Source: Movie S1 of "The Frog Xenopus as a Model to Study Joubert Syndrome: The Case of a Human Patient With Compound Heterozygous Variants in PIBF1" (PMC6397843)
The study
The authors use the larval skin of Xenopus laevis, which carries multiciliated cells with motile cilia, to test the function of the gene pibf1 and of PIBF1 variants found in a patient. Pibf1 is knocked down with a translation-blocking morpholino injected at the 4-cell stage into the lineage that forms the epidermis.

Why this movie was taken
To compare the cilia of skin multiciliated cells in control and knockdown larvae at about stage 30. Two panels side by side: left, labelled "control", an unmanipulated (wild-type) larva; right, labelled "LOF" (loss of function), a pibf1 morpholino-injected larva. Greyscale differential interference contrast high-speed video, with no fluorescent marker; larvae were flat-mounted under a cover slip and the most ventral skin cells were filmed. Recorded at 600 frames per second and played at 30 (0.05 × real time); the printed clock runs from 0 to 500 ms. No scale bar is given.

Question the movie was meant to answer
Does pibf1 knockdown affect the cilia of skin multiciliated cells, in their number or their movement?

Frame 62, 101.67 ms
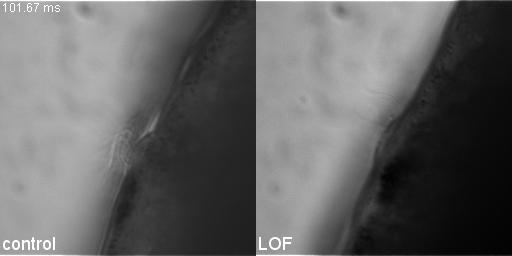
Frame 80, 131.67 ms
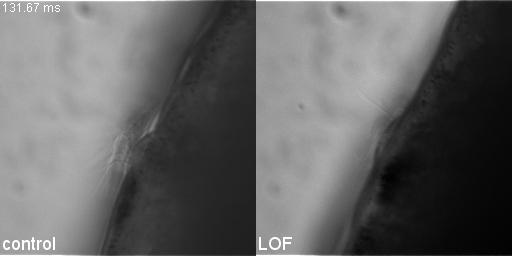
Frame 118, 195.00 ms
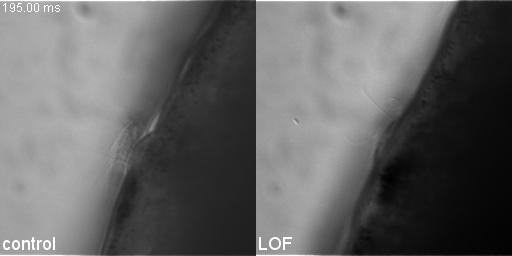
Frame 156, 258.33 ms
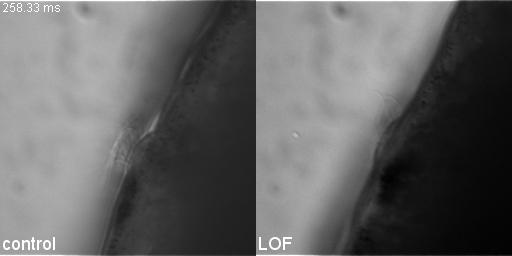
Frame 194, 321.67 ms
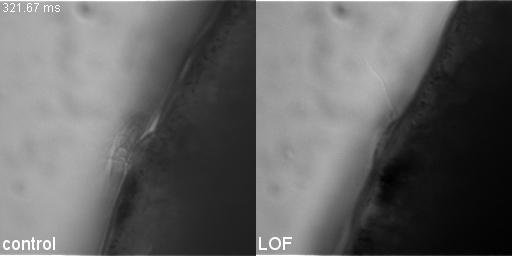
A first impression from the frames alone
Two neighbouring morphant cilia appear to go from near antiphase to nearly in step within half a second. Seen: steep extensions recur near 3, 88, 157, 225, 315, 393 and 467 ms. Leaning extensions recur near 50, 127, 195, 268, 340, 410 and 477 ms. The lag from steep to leaning is about 40-45 ms for four beats, roughly half a cycle, then about 25, 17 and 10 ms. The change is not a smooth drift. Sampled every 43 frames, the steep posture is present at frames 52, 95 and 138 but absent at 181, so most of the slip starts with one long cycle of about 90 ms between 225 and 315 ms. In the other strobed series, frames 26, 69, 112 and 155 show mainly curled or low cilia, while 198, 241 and 283 show parallel extended ones. Established: pairs of Chlamydomonas flagella can show phase slips and can beat in phase or in antiphase. Inference: with so few neighbours, two cilia may behave as an isolated pair of weakly coupled oscillators, which a dense tuft would hide. The main weakness is that cilium identity is inferred, because one cilium passes through both steep and leaning postures during its power stroke.

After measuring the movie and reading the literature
Two sparse skin cilia change relative timing
On one knockdown frog skin cell with few cilia, two neighbouring cilia go from about half a beat apart to almost in step within half a second; slightly different, noisy beat rates are enough to explain this, but the clip is too short to say whether the cilia also influence each other.

The morphant cell keeps so few cilia that single ones can be followed. Background-subtracted frames show at least three long cilia in the upper group, not two. A has its base to the lower left and appears leaning, B unfolds from a hook at the right, and C rises out of focus and then stands steep. All three are visible together at frames 201-209, 241-252 and 285-288. The reported 'steep' posture therefore mixes B and C.

The change in lag is real for this one pair. The lag from B to A is 38, 28, 32, 33, 13, 8 and 2 ms over seven beats, and a second pair of landmarks also falls, from 40-47 to 15 ms. The largest single fall lies in one 90 ms cycle of B. The one duplicated frame is worth 1.7 ms. Whether the fall is a step or a drift cannot be decided.

Its cause is open. The strict idea of an isolated pair is contradicted by the third cilium, but coupling can be neither shown nor excluded. A beats every 71 ms and B every 77 ms with more scatter; the difference is not significant. Independent oscillators with these intervals yield the observed change as their median outcome, and equal-period ones with the same jitter match it in 9% of runs. The lag does not slow near zero and the fitted attraction to in-phase is not positive. However, six steps would detect a coupling of 0.1 cycle per beat in at most about 22% of simulated cases.

Three measurements go against simple independence. In the authors' Figure 6M, another window or cell, the two cilia's intervals, read by eye, co-vary almost perfectly (r = 0.996, n = 5), and the last four lags hold within 3.7 ms, which chance gives in 0.2% of trials. All five steep C appearances fall within 13.4 ms of a B event, though missed beats could bias this. Figure 6M also moves away from step, so it does not support a general approach to synchrony. I put independent drift or noise at about 55% and weak coupling at about 30%.

The paper reports lost coordination and plots Figure 6M, but the passages I read give no phases or frequencies. Drift, slips and locking at an 8% frequency difference are described for Volvox, and slips for Chlamydomonas. What remains new is modest: beat-by-beat timing of one pair on one sparse vertebrate cell. Nothing here concerns pibf1 itself, because the wild-type tuft cannot be resolved into single cilia. Films of many seconds from several sparse cells would settle it.

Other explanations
1. Weakly coupled cilia (not necessarily a pair) with a slip. For: lag near 0.45 cycle for several beats, drop tied to one long B cycle, C always seen near B, Figure 6M's co-varying intervals and held lag. Against: no slowing as the lag reaches zero, no positive attraction in the fit, early lags already vary by 10 ms. The strict 'isolated pair' form is contradicted by the third cilium and the lower group. About 30%.

2. Mixed identity: some B events belong to C, making the 89-90 ms cycle partly a bookkeeping error. For: B and C overlap at frames 130-148 and 160-175. Against: 6 of 6 automated events have the same hook signature and A is separable throughout. About 11%.

3. Disturbance by lower-group cilia sweeping in near frames 150-165. For: it falls inside B's long cycle. Against: similar sweeps near 95-103 and 240-250 are in B cycles of 42 and 45 frames. About 3%.

4. Artefact (splice, drift, frame drop). One duplicate worth 1.7 ms against a 36 ms change. Under 1%.

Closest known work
Nearest opened: PMC4113993 (Brumley 2014, passages), two Volvox cells held apart. With an 8.2% frequency difference the phase difference drifts about linearly when far apart, shows synchrony broken by brief slips at intermediate spacing, and locks when close. Same: lag change at a similar frequency difference. Differs: separate algal cells, long records, controlled spacing.

PMC3973360 (Wan 2014, passages): phase slips and drifts of Chlamydomonas flagella over thousands of beats, with a demonstrated locked state, which is absent here.

PMC9940908 (zebrafish nose, passages): frequency heterogeneity limits synchrony to local domains; cilia of one cell appear similar in frequency. Dense carpet, no single-cilium phases.

PMC11535434 (Pa2G4 in Xenopus, passages): knockdown impairs ciliogenesis and beating; no pairwise phase in what I read.

PMC9680496 (review): only reference-list passages returned; it cites Pellicciotta 2020 on brain cilia, not opened.

PMC7616080 (abstract only): ptx1 switches between in-phase and antiphase.

Left as new: beat-by-beat relative timing of 1 pair of residual cilia on 1 Xenopus skin cell. My searches found no such tracking; they cover only open titles and abstracts.

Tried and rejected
- My first reading, that three independent cilia show no locking: narrowed, because the coupling test has little power and Figure 6M and the C-to-B timing go against it.
- C at 17 Hz: needs one unseen beat near frame 160 (residuals up to 5 ms, against 19 ms without). The 17.2 Hz spectral peak is compatible but 0.5 s resolves only about 2 Hz. Not used as evidence for drift.
- Automated A-band energy: too noisy; A was read by eye at two landmarks.
- Figure 6M as a copy of the movie: event times do not match.
- Step versus line: undecided.

